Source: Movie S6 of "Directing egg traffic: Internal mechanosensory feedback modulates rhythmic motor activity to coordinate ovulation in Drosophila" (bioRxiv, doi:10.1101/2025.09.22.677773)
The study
The authors examine sensory neurons in the lateral oviducts and motor circuitry in the abdominal part of the ventral nerve cord (VNC), using genetics, egg-laying assays and calcium imaging.

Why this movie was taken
It is part of the description of calcium activity in neurons expressing insulin-like peptide 7 (ILP7). The group filmed is the embryonic ILP7 neurons, which the paper says innervate the intestine; a companion movie shows the female-specific post-embryonic ones. Adult female VNC, ex vivo, without the brain; Ilp7-GAL4 drives the calcium sensor GCaMP6m (signal rises with calcium). No stimulus is described for this recording. Single panel: a localised multicoloured signal (blue to red, apparently pseudocoloured GCaMP intensity; colour scale not given) over a purple-pink, apparently transmitted-light, view of the tissue. Confocal, 10× or 20× objective, 300 frames. No labels, clock or scale bar; frame interval not stated. Identification rests on the file caption and order.

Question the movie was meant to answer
What does the calcium signal in these neurons do over time?

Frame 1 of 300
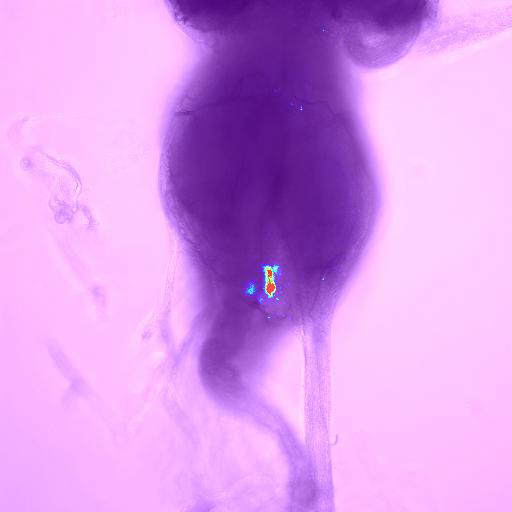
The ILP7 neurons filmed here sit in the isolated ventral nerve cord of an adult female, the fly's counterpart of a spinal cord. Their signal is confined to a small patch near the midline of the tapering end of the tissue, consistent with the abdominal ganglion. In other work, about half of the 16–20 ILP7 neurons innervate the adult hindgut, and their dendrites intermingle with those of ILP7 cells in more anterior segments that do not (PMC3038267); the female-specific, post-embryonic ones are thought to act on the oviduct. When such a neuron fires, voltage-gated channels admit calcium, which triggers transmitter and peptide release; GCaMP6m reports that rise, smoothed over many spikes. With the brain removed and no stimulus described, the recording asks whether these cells are active on their own or through local circuits, and whether they act together.

At the start, the reporter is strong in an elongated group along the midline, with two bright cores that are probably neighbouring cell bodies or clusters, and weaker in a separate spot to one side. Individual cells cannot be resolved. Nor can one frame tell whether the bright cores have high calcium, more sensor, or better focus, so resting and firing states remain open until the signal is followed in time.

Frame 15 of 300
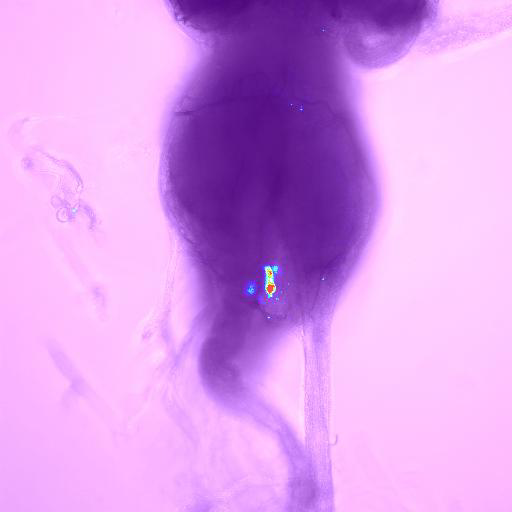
The posterior ILP7 cells go through one brief fall and recovery of calcium, while the anterior part of the midline group slowly loses signal. The posterior core's strongest GCaMP6m signal almost disappears by frame 4 and is fully back by frame 6, a swing larger than the frame-to-frame flicker around it. The anterior core shrinks, partly recovers midway, and ends as a small remnant. The lateral spot drops for a single early frame, then holds and ends only a little dimmer. The cord itself stays in place, so gross movement is an unlikely cause.

A short fall with a quick return fits a pause in firing: calcium is pumped out, then enters again when spiking resumes. Because the anterior core does not dip at the same moment, uniform dimming or refocusing explains it poorly. The slow anterior decline could be falling activity, but early bleaching or a slight focus change could also contribute. One dip does not yet show a rhythm, and the lateral cell's single-frame drop is too brief to read.

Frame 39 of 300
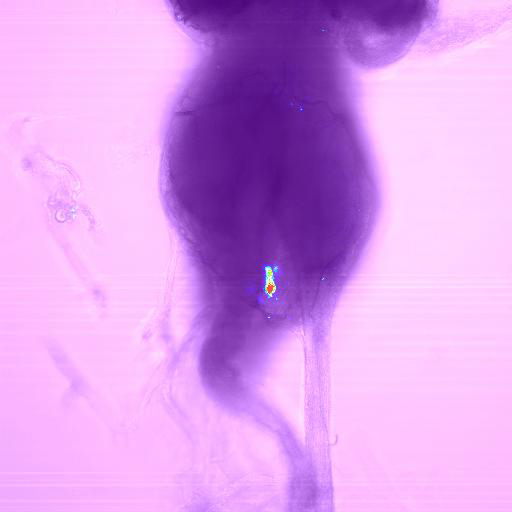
The posterior and lateral ILP7 cells fall and recover almost together, and the lateral cells then go on cycling. Near frame 19 the posterior core loses most of its strongest GCaMP6m signal, the lateral spot vanishes a frame later, and both are back by frame 23. The lateral spot weakens again around frame 32, rebounds, then fades steadily over about four frames until it is almost gone, while the posterior core shows only a slight dip. The anterior core brightens and dims twice on a falling trend and has lost its brightest signal by the current frame.

The joint dip suggests that posterior and lateral cells can share drive or coupling, so that a pause in firing lets pumps clear calcium from both. The later lateral fade without a deep posterior dip shows that the link is loose. That fade begins before scan streaks cross the present frame, so the streaks do not explain it; a nearly silent cell clearing its calcium does. The anterior recoveries mean that bleaching alone cannot explain its decline either.

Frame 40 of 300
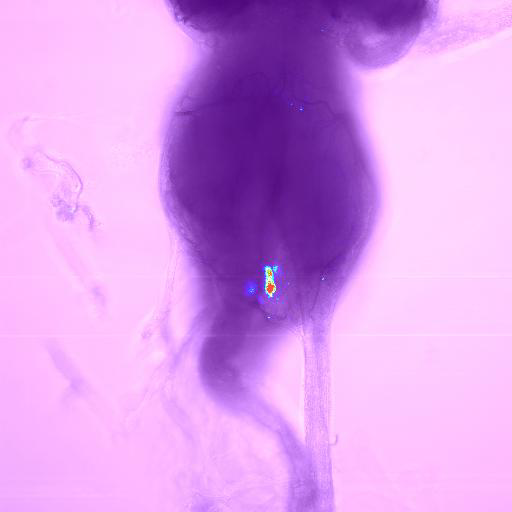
The lateral ILP7 cells begin to regain calcium after a near-silent gap of about three frames. Their GCaMP6m signal returns in a single frame, at the same place beside the midline group, though still dimmer than before. The anterior core also regains a small bright patch, while the posterior core stays strong and nearly unchanged.

A jump this sudden after a gradual fade fits renewed spiking, because calcium entry is faster than its clearance. Most scan streaks clear in the same frame, but the lateral signal had already faded before they came, and the midline group beside it was little affected by them, so the streaks are an unlikely cause. A single frame cannot show whether this is the start of a full rise, and the recovery at two sites only hints at shared drive.

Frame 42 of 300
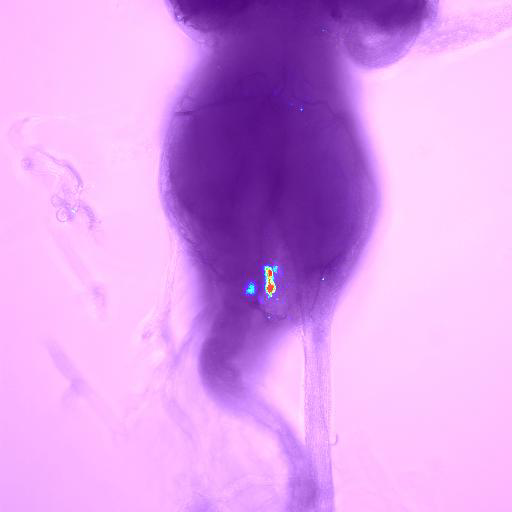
The lateral ILP7 cell or cluster and the anterior part of the midline group gain calcium together. The lateral GCaMP6m signal brightens sharply in the next frame to its highest level so far and holds. The anterior core builds over both frames into a solid bright patch, while the posterior core stays strong with little net change. The rise that began in the previous frame was therefore a real onset.

Shared synaptic drive or electrical coupling could recruit these cells together, and the posterior core might join unseen because its signal is already near the top of the display scale. A loose tissue fragment beside the cord is still settling after the streaked frames, but the cord itself does not move and nearby tissue does not brighten, so a focus shift is a weaker explanation than firing. The steep lateral rise after a slower fade is the shape expected of calcium entry followed by pumping.

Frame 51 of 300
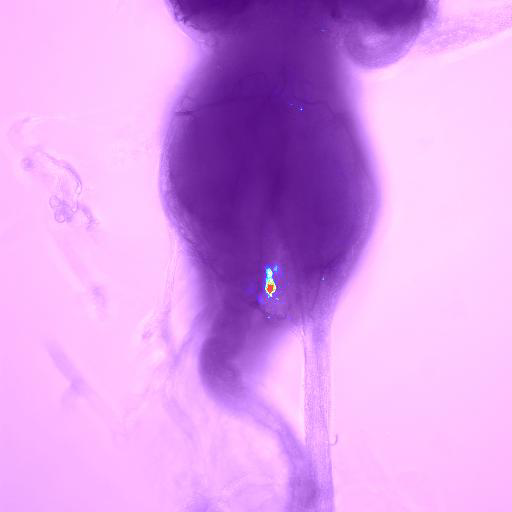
The ILP7 neurons now separate into two patterns of activity. The lateral cell or cluster and the anterior part of the midline group lose GCaMP6m signal together over several frames, until the lateral site is nearly undetectable and the anterior one has lost its bright core. The posterior core dips sharply partway through, then regains its strength over the next frames while the other two keep fading.

This decline, with the cord in place and no scan streaks, fits calcium being pumped out after a shared rise. The posterior recovery argues against bleaching or uniform dimming, and suggests renewed calcium entry there, perhaps from separate synaptic drive or intrinsic firing. The lateral site has now risen and faded more than once, which fits repeated bursts; whether the anterior part will rise with it again remains to be tested.

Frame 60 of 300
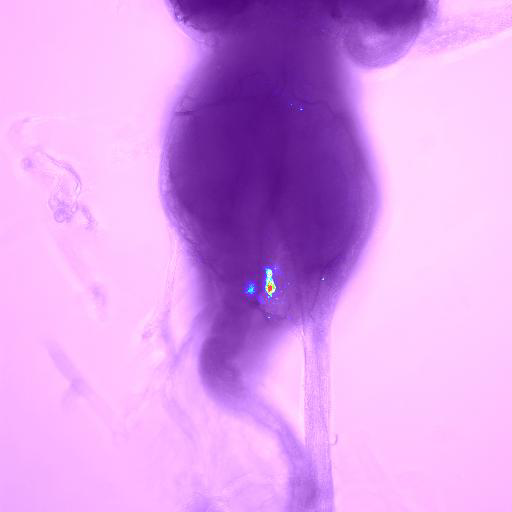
The ILP7 neurons go through another cycle of falling and rising GCaMP6m signal, and the lateral site rejoins it. The posterior core first dims over about three frames until its strongest signal is gone, while the anterior part also weakens. It then recovers within two frames to near its earlier strength. The lateral cell or cluster reappears during this recovery and holds. The anterior part recovers last, only partly and only by the current frame.

The repeat, without scan streaks or movement of the cord or the loose tissue beside it, favours recurrent calcium transients: a burst admits calcium, then pumps clear it. The posterior core now falls and rises with the lateral site, which revises my earlier split into two patterns. The staggered recovery could reflect shared drive reaching cells with different thresholds, probably from local circuits or intrinsic rhythm since the brain is absent.

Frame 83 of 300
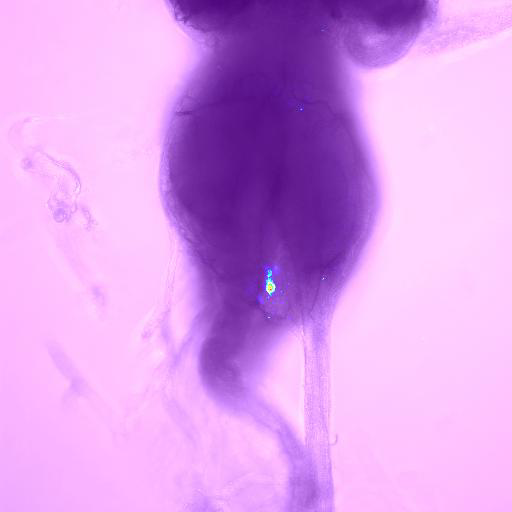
The lateral ILP7 cell or cluster completes another cycle, and the posterior core again dips and recovers around the lateral rise. The lateral GCaMP6m signal fades, is gone for about six frames, returns within two frames near frame 73, and is gone again before the current frame. The posterior core stays strong through the lateral fade, drops just as the lateral site returns, and is rising steeply again two to three frames later; by the current frame it has begun another fall. The anterior part briefly rebounds early, then stays dim and does not join the lateral return.

This weakens my earlier lateral–anterior pairing, while the lateral and posterior rises remain close in time, here with the lateral cells leading. The pattern fits recurrent calcium entry and clearance driven by intrinsic bursting or local circuits that reach each site at slightly different moments. The brief opposition between the two sites argues against uniform dimming or bleaching; it looks more like a short lag than alternation, and does not establish inhibition.

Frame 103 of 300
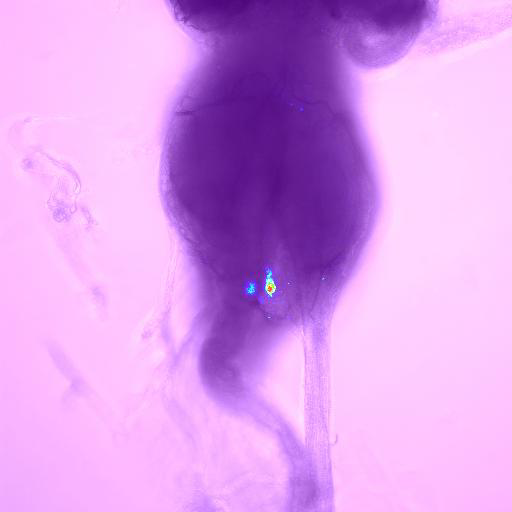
The lateral ILP7 site and the posterior core rise together twice, then fall at different speeds. From a low point, both gain GCaMP6m signal; the lateral site is lost within about seven frames, while the posterior core stays strong longer before losing its brightest signal. By the current frame both have risen again, about 15 frames after the previous joint rise, with the posterior core nearly as strong as before. The anterior part stays dim, with only small changes.

This supports one shared rise with unequal decay over alternation between the two sites. Common synaptic input, electrical coupling or a shared local rhythm could start each burst, with the posterior cells firing longer, clearing calcium more slowly or simply having more detectable sensor. With the brain removed, such drive probably arises within the cord. The repeat, with the cord in place, favours recurrent transients over bleaching, and the spacing resembles that of the two preceding lateral rises, although a few cycles do not prove a regular rhythm.

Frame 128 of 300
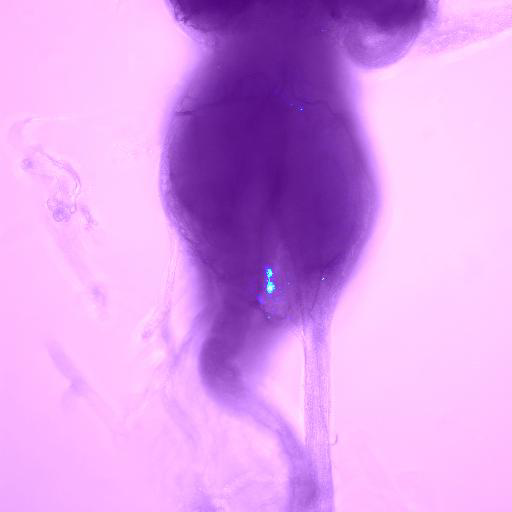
The lateral ILP7 site starts another calcium cycle, and this time the midline group peaks after it. Its GCaMP6m signal fades until it is lost, returns about 17 frames after the previous rise, then nearly vanishes within another four frames. The posterior core stays strong through that fade, weakens slightly as the lateral site returns, then peaks together with the anterior part as the lateral site fades. By the current frame the posterior core has fallen steeply, leaving two dim midline cores of similar strength.

That rapid fall weakens my suggestion that the posterior cells simply clear calcium slowly; their sustained signal more likely reflects prolonged or repeated firing. The anterior part's return, and the lateral site's lead, fit staggered recruitment by a circuit or coupling within the cord better than a simultaneous start. Uneven intervals suggest recurrent bursts, not yet a regular rhythm. The cord outline stays fixed, but small focal shifts remain possible.

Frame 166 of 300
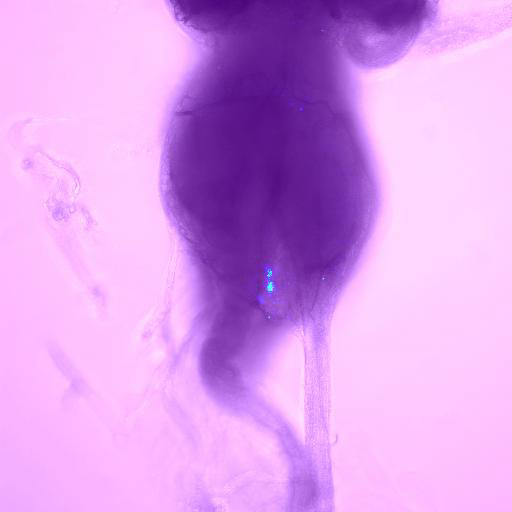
The posterior ILP7 cells fire two separate bursts and then shut down quickly, and the lateral site answers each of them briefly. GCaMP6m signal in the posterior core rises within three frames of the last low, sags, and falls to a clear low near frame 144. It recovers within two to three frames, declines only slowly for about 16 frames, then collapses within three. The lateral cell or cluster brightens with the first rise and fades within about seven frames; it returns about 18 frames later, just after the second posterior rise, and is gone again some six frames on. The anterior part stays comparatively weak and ends dim.

The second burst lasts longer than the first, so the posterior cells probably keep firing until their drive stops rather than running for a fixed time. The lateral cells respond more transiently, perhaps because they have a higher threshold or adapt faster. Both lateral returns fall within two frames of a posterior rise, which supports shared drive with unequal persistence, although coincidence alone cannot show a connection.

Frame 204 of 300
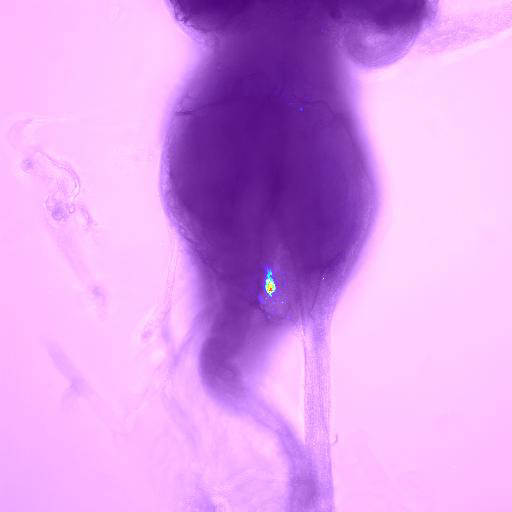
The posterior ILP7 cells fire through three active phases in 38 frames, and the lateral cell or cluster joins the first strongly and the second late and faintly. Posterior GCaMP6m signal surges within four frames of its low, with the lateral site lighting up alongside; the lateral site is dark again within about five frames and the posterior core within eight. The posterior core then recovers, sags to a moderate level that lasts about ten frames, falls near frame 200, and rises strongly again by the current frame. The lateral site reappears for about five frames in the middle of that moderate level, without a sharp posterior rise, and is absent from the last surge.

The first phase fits shared drive, but a lateral response at moderate posterior calcium, and none at the final strong rise, argues against a simple higher threshold in the lateral cells. They may keep a rhythm of their own that is only loosely tied to the posterior one. The anterior part changes little while the posterior core swings widely, making a uniform focal shift unlikely; bursting, intrinsic or driven by circuits within the cord, remains the better explanation.

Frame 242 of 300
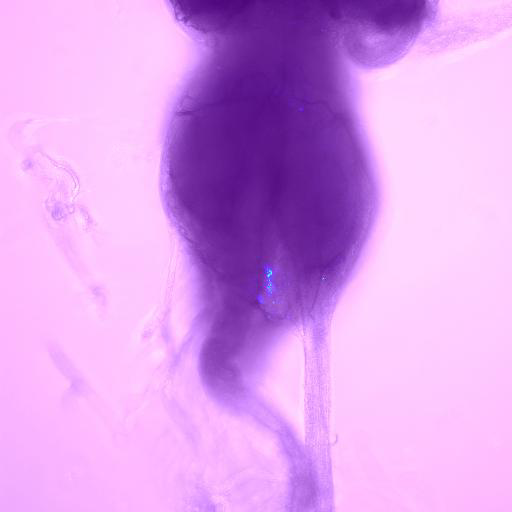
The posterior ILP7 cells now burst repeatedly, with near-silent gaps between bursts. Their GCaMP6m signal falls steeply within six frames of the last peak, peaks again about 12 frames after it and once more about 18 frames later, each time falling to a dim remnant weaker than the anterior part. Such complete resets mean calcium entry stops and pumps clear the load before the next burst. The gaps were shallower in earlier cycles, but the intervals are similar, which supports a loose, recurring rhythm, probably intrinsic or from circuits within the cord.

The lateral site rises in step with the middle peak and is gone about six frames later, while the posterior core is still fairly bright. The other two peaks are only slightly weaker and have no lateral response, so posterior strength alone does not decide whether the lateral cells join; recruitment is variable. The anterior part stays nearly constant, arguing further against focus or bleaching. In other peptidergic neurons bursts favour peptide release, but release is not visible here.

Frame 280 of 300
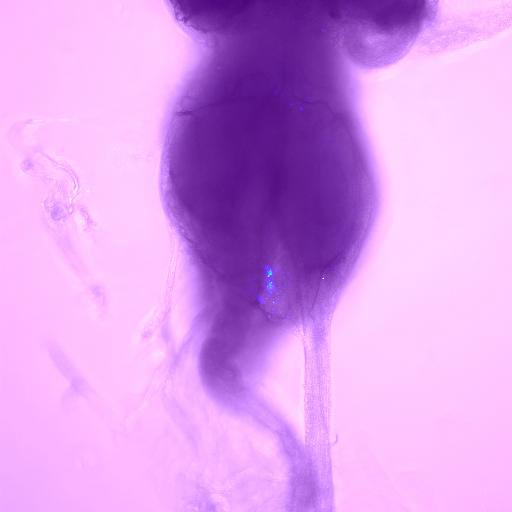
The posterior ILP7 cells keep bursting on much the same loose schedule. Their GCaMP6m signal surges within three frames of each low to peaks about 18 frames apart, and each time drops back to near its low within about nine frames. With the earlier peaks, this makes five over 62 frames, averaging between 15 and 16 frames apart, but the individual intervals range from 12 to 18, so the rhythm recurs without being clock-like. Both new peaks are as strong as the last few, so the burst generator, intrinsic or within the cord, shows no rundown here and the sensor no obvious bleaching.

The lateral site appears only faintly, starting about three frames after the first peak while the posterior core is already falling, and is not seen with the second peak. It can thus rise when posterior calcium is on its way down, which is a less consistent link than my shared-drive idea implied. The anterior part barely changes, so the rhythm belongs mainly to the posterior cells, although overlap at this resolution could hide weak participation.

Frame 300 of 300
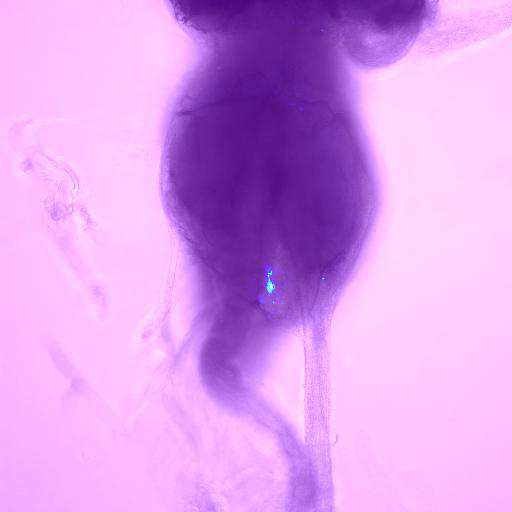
The posterior ILP7 cells burst twice more, and each calcium transient rises faster than it falls. Their GCaMP6m signal surges from near its low to a strong peak within about three frames, then fades over about seven frames, rests briefly, and peaks again 13 frames after the first peak. At the end, the cells are already well down from that second peak. This shape fits a brief burst of firing that admits calcium quickly, followed by slower pumping and release from the sensor, and is hard to produce by focal drift.

The two new peaks make seven over 93 frames, about 15 to 16 frames apart on average. The lateral site shows no detectable signal through both peaks and the anterior part changes little, so the posterior bursts do not need lateral activity and the shared drive I proposed remains unproven. In this isolated cord, the posterior cells are rhythmically active without brain input or any described stimulus, but whether they generate the rhythm or inherit it from local circuits stays open.

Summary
ILP7 neurons in the abdominal part of the cord show recurrent rises and falls in calcium without the brain or any described stimulus. A burst of firing probably opens calcium channels, and pumps then clear the load. At frame 1 the anterior and posterior midline sites were bright and a lateral site was weaker. The posterior core cycled from the outset, at first as short dips from a high level (near frames 4, 19, 47 and 54). Its gaps deepened through the middle of the movie (lows near 85, 100, 129 and 144) until, from about frame 200, it fired discrete bursts from a near-silent baseline. Those late peaks came on average 15–16 frames apart, rising in about three frames and falling back to near baseline over about seven to eleven. The lateral site rose about every 12–18 frames up to frame 148, then about every 22, and was last seen, faintly, near 253. The anterior part faded after frame 44, with partial returns near 60–72 and 121–127. At frame 300 the posterior core was well down from its last peak.

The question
Calcium in these neurons is not steady: it oscillates spontaneously, clearly in both the posterior midline and lateral cells. Seven posterior peaks between frames 204 and 297, with intervals of 12 to 18 frames, show a recurring but not clock-like rhythm. Coordination is partial. About eight of thirteen lateral rises begin within two frames of a posterior rise, roughly twice what chance alignment would give, as at 56, 87, 102, 170 and 215. Others start during a posterior plateau (192) or decline (251), and posterior bursts at 234, 266, 284 and 297 have no lateral response. The scan streaks at frames 13–14 and 39–40 do not account for these cycles, and the cord does not move. Frequency in seconds is unknown, the colour display saturates early on and hides weak signal, single cells are unresolved, and the embryonic identity rests on the caption.

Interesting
First, bursting persists without the brain. The generator lies in the cord, either within these cells or in circuits driving them. In the paper's companion recording captioned dissociated ILP7 neurons (Movie S7), several cells still rise and fall, largely out of step, which favours an intrinsic contribution. I am confident of the oscillation, less so of its source, because how fully those cells were isolated is not clear from the movie. Blocking synaptic transmission here would separate the options.

Second, the posterior cells shift from high calcium with brief dips to short bursts with silent gaps, while the lateral rhythm slows and stops and the anterior signal is largely lost (compare frames 42, 144, 204 and 300). Excitability may fall as the explant ages, or tonic drive may fade. Confidence is moderate to low, because bleaching could lower the whole display and expose the gaps. A calcium-insensitive red marker would test this.

Third, lateral rises often coincide with posterior ones but can lead, lag or be absent. Weak coupling between oscillators with similar periods would explain this better than a single common command. In other work the dendrites of hindgut-innervating ILP7 neurons intermingle with those of more anterior ILP7 cells (PMC3038267), a possible site for such coupling. Confidence is low to moderate. Faster single-cell imaging, then gap-junction knockdown or activation of one site, would test it.

